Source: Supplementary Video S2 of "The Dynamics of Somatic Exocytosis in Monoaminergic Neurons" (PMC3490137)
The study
The authors use three photon and TIRF microscopy to follow the storage, transport and docking of serotonin vesicles in serotonergic neurons from the raphe nuclei of neonatal Wistar rats, before and after depolarization with high potassium.

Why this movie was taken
It is the post-stimulus half of a pair; the other movie shows the same plane before depolarization. It shows the cell body and processes of a serotonergic neuron in a living raphe brain slice, filmed about 10 min after adding depolarizing solution (final 50 mM K+, 8 mM Ca2+). No dye is added: the signal is serotonin's own fluorescence, excited at 740 nm, in false colour by intensity. Fluorescent spots are vesicles or unresolved vesicle clusters. Single panel, single optical slice, so spots can also move out of the plane. 13 frames, 3 s apart (about 36 s). Scale bar 5 µm. Which part of the frame is cell body or process is not labelled.

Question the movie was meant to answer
How do the serotonin spots behave over tens of seconds after depolarization, in position, number and brightness?

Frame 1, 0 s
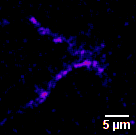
This serotonergic raphe neuron stores serotonin in vesicles, where VMAT2 concentrates it from the cytosol until its native fluorescence stands out under three-photon excitation. Serotonin neurons release not only at terminals but also from soma and dendrites, and in raphe neurons depolarization and L-type calcium channels can trigger it (PMC6307465). In leech serotonin neurons, stimulation sends vesicle clusters along microtubules to the plasma membrane, at an estimated 11 to 95 nm/s, where they fuse over minutes (PMC3463611). High potassium imposes the depolarization here, and the raised calcium strengthens the drive for entry. The movie asks whether the remaining vesicles travel, dock or empty.

About 10 min into the stimulus, the neuron still holds substantial serotonin, so its stores are not exhausted. The serotonin sits in discrete clusters strung along two arms that converge on a broader, dimmer region, probably two processes meeting the cell body. The richest store is an elongated cluster over 3 µm long at this junction. It lines a rounded dark area and curves around its far side into a short tail, perhaps a third process. The dark area opens onto the empty surroundings instead of being enclosed, so it is more likely space outside the cell than the nucleus. Most bright spots are about a micrometre wide, far larger than single vesicles, so they are most likely groups. How much has already been released, and whether any cluster is docked, cannot be judged from one frame.

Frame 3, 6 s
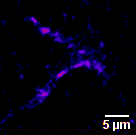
Over these 6 s the neuron keeps its serotonin clusters largely in place, while the signal within them shifts locally. The main stores stay within about a micrometre of where they were, as expected if vesicles are tethered to cytoskeleton or crowded by other organelles, or already docked; one optical slice cannot tell these apart.

Midway along the lower arm, two clusters about 1.5 µm apart become one brighter, elongated group, first joined at 3 s. Vesicles may be bunching there, although a slight focal shift could also bring them into view together. On the upper arm, the middle cluster brightens at 6 s while its neighbour nearer the junction, brightest at 3 s, dims, but no vesicles are seen passing between them.

The junction store is slightly less compact at 6 s, so some release is possible. However, the lowest large cluster loses its bright core at 3 s without losing total signal and regains it at 6 s, and a compact spot in the broad region nearly vanishes and returns over the same frames. Emptied vesicles would probably not refill through VMAT2 that fast, so brief dimming alone does not show exocytosis. Movement through the plane or photon noise is likelier.

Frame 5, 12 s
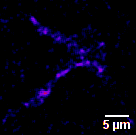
The neuron holds its serotonin stores at the same sites while the signal within them switches back and forth, so this interval shows local rearrangement or focal movement more than net emptying. The junction store brightens at 9 s into several spots along the edge of the dark area, which weakens my earlier suggestion of release there, then at 12 s fades to about two thirds of its 6 s signal. The lowest lower-arm cluster does the opposite and is most compact at 12 s. A small cluster above the junction nearly vanishes at 9 s, as it did at 3 s, and is back at 12 s; fusion followed by refilling at the same site is unlikely that quickly. The 9 s arrangement thus resembles 3 s, and the 12 s one resembles 6 s, as if two slightly different depths of the cell were coming into view in turn.

Around the curve, a bright spot at 9 s gives way to one about 1.8 µm farther along at 12 s. One carrier moving at roughly 0.6 µm/s would fit microtubule motors, but serotonin was already present at the second site, so vesicles may simply have gathered or come into focus there.

The middle upper-arm cluster loses its 6 s brightness, but only returns to its level at 0 and 3 s, so this gives no sign of release.

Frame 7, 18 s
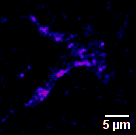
The neuron again keeps its main serotonin stores, and the fluctuations are mostly reversible, which argues against net emptying. At 15 s the junction store extends as a nearly continuous band along the dark area while both large lower-arm clusters dim and their signal spreads along the arm. By 18 s those two clusters are bright and compact again and the band has shortened. The neuron therefore shows the 3 and 9 s arrangement again at 15 s and the 6 and 12 s arrangement at 18 s. Vesicles loosening and re-bunching would hardly keep step with the frames, so the optical slice probably alternates between two slightly different depths, or the tissue moves in a regular rhythm.

Around the curve, the 12 s spot dims at 15 s while one about 2 µm farther along appears; at 18 s the first site is the brighter again. The farther site was also visible at 3 and 9 s, so vesicle groups at two fixed sites, seen alternately, explain this better than one travelling carrier.

A small spot between the arms, several micrometres from either, brightens at 18 s to its strongest yet, at a site where it was also seen at 6 and 9 s. It is probably a real serotonin store, perhaps in a neighbouring process.

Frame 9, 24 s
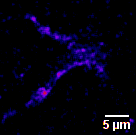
The neuron keeps its serotonin in the same places, and its vesicle groups again appear to loosen and re-form rather than leave. At 21 s both large lower-arm clusters divide into pairs of weaker spots while the junction store brightens. By 24 s each cluster has a single bright core again, the junction store is weaker, and the broad region beside it brightens. This continues the frame-by-frame switch seen since 3 s. No vesicles are seen crossing between these stores, so a slice alternating slightly in depth remains likelier than transport: one view would favour the store at the cell's edge, the other the interior and the lower-arm cores.

The junction store now forms a thinner, more even band along the dark area, dimmer than at 18 or 21 s. Some vesicles may have released serotonin or dispersed, but it recovered from similar dimming earlier, so only lasting loss would support exocytosis.

The spot between the arms fades at 21 s and returns at the same site, strengthening the case for a real serotonin store there, perhaps in a neighbouring process. The group around the curve likewise spreads and regathers in place, as a fixed group seen at alternating depths would.

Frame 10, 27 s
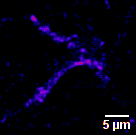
The neuron's junction store recovers, so its dimming at 24 s was not lasting loss and I drop it as a sign of release. The thin band along the dark area regains a bright elongated group and a separate bright spot beside it, while both large lower-arm clusters lose their compact cores and their serotonin signal spreads along the arm. The same arrangement has now come back in every second frame: 3, 9, 15, 21 and 27 s. Vesicles would have to cover about 5 µm in 3 s, roughly 1.7 µm/s, to carry serotonin from the nearer cluster to the junction, then reverse in the next frame. Leech serotonin clusters are estimated to move at under 0.1 µm/s (PMC3463611), so a slice alternating slightly in depth remains likelier than transport.

The broad region above the junction store becomes dimmer between its spots, as in the earlier frames of this set, although this time one compact spot there stays in place. The change of view could sharpen the band and remove the haze without any vesicles moving to the edge. The outermost upper-arm cluster also brightens in place, again as in those frames, and the cell's total signal is its highest so far, showing no general depletion.

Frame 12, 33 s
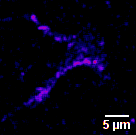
The neuron still holds its serotonin at the same sites, and the two arrangements go on alternating rather than any group leaving. At 30 s the store along the dark area thins to an even band while the lower arm's nearer cluster sharpens into two bright spots; by 33 s this has reversed, and the junction store shows several dense groups. A 3 to 4 µm shift in 3 s would need about 1 µm/s, within the range of microtubule motors, so speed alone does not exclude transport of single vesicles. The immediate reversal, in step with the frames and with no group seen midway, favours alternating depth.

Around the curve, the bright group at 30 s dims while another about 2 µm closer to the junction brightens. That second site already held serotonin at 27 s, again fitting fixed groups.

The broad region's haze returns at 30 s and largely stays at 33 s, so it gives no support for vesicles gathering at the edge. Its compact spot spreads by 33 s, as it did at 3, 9, 15 and 21 s, which fits defocus better than release. The cell's total signal peaks at 30 s, so the neuron shows no net loss over this interval.

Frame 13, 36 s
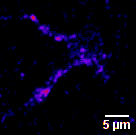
The neuron ends the movie with its serotonin stores still in place, and this interval again shows signal changing between sites more than net emptying. The junction store loses its dense cores and spreads into a dimmer band, while the farther, larger lower-arm cluster regains a bright core, the same opposition as before; the nearer cluster brightens only slightly and stays loose. Along the upper arm, the outer and inner groups brighten while the one between them dims. An undulating process viewed at a slightly different depth could produce that pattern, and these outer and inner groups have tended to vary together. In earlier frames, however, they were mostly bright with the junction store, so their rise now departs from the usual switch; local re-bunching or photon noise may contribute.

The compact spot in the broad region re-forms, so it was not emptied. The bright spot at the junction store's far end disappears, leaving only weak signal; exocytosis, dispersal or defocus could explain this, and no later frame can test whether the loss lasts.

Over 36 s, then, I see no sustained depletion or clear directed transport. The cell's signal is about 18% higher in the last three frames than in the first three, but the surrounding background rises too, so added serotonin need not be the cause. Vesicles may have released serotonin during the preceding 10 min, which only comparison with the pre-stimulus movie could suggest.

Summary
Serotonin neurons concentrate serotonin into vesicles through VMAT2. In leech serotonin neurons, stimulation brings vesicle clusters along microtubules to the somatic membrane, where they fuse over minutes (PMC3463611); raphe neurons also release from soma and dendrites (PMC6307465). About 10 min into high potassium, this neuron still holds substantial serotonin, in groups along two arms (probably processes) and in a store at their junction, along the edge of the probable cell body.

The groups keep their sites for 36 s while seeming to loosen and tighten. Most of this is one regular switch between successive frames. At 3, 9, 15, 21, 27 and 33 s the junction store and the outermost upper-arm group tend to be bright and the lower-arm cores loose; in the frames between, the lower-arm cores and the compact spot in the broad region are bright and the junction store is weaker. The switch is clearest from 9 to 27 s and breaks down partly at 36 s. Its lockstep with the frames suggests that the slice alternated slightly in depth, or that tissue motion happened to match the frame timing; vesicle transport is a poor explanation. The pre-stimulus movie shows no such switch. The tissue also drifts steadily by about 0.4 µm, which is not vesicle transport.

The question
In position, the serotonin groups stay at recognizable sites apart from the shared drift, and no group can be followed travelling between them. Their number is uncertain because they split and merge as the two views alternate, but the main stores persist. In brightness, each site fluctuates without sustained net loss: the junction store recovers after every dimming except the last, at 36 s, which has no follow-up. The cell's total signal ends about 18% higher than it began, but background rises too. Docking and single fusions cannot be resolved in one slice at 3 s intervals.

Before the stimulus, the displayed signal of the cell was about twice as strong and its pattern steadier. Release during the preceding 10 min would fit, and potassium depolarization does release somatic serotonin in raphe neurons (PMC7373235). However, the arms have also changed shape and the background fell at least as much, so a shift of plane or detection could explain much of the difference.

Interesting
1. The upper arm holds three persistent groups about 3 µm apart, where the pre-stimulus movie shows a bright, nearly continuous stretch. Partial release or swelling of the process might have left beads, or the slice may cut the arm differently. I am confident the groups persist, unsure how they arose. A membrane dye would show swellings; z-stacks spanning the stimulus would test the plane.

2. The two alternating arrangements can mimic transport: signal seems to jump 2 to 5 µm within 3 s and return. I am confident of the alternation, less so of its cause. Faster frames with a stable reference label would separate a focus change from a real rhythm in the neuron.

3. The junction store lines a rounded dark area that opens onto empty surroundings, and before the stimulus the cell body is a rounded, dimmer region on the other side of the store. The dark area is therefore probably outside the cell, which would put these vesicles near the plasma membrane, where docking is possible. I am fairly confident of the side, not of docking. A membrane dye would confirm the edge; TIRF on cultured neurons could test docking.

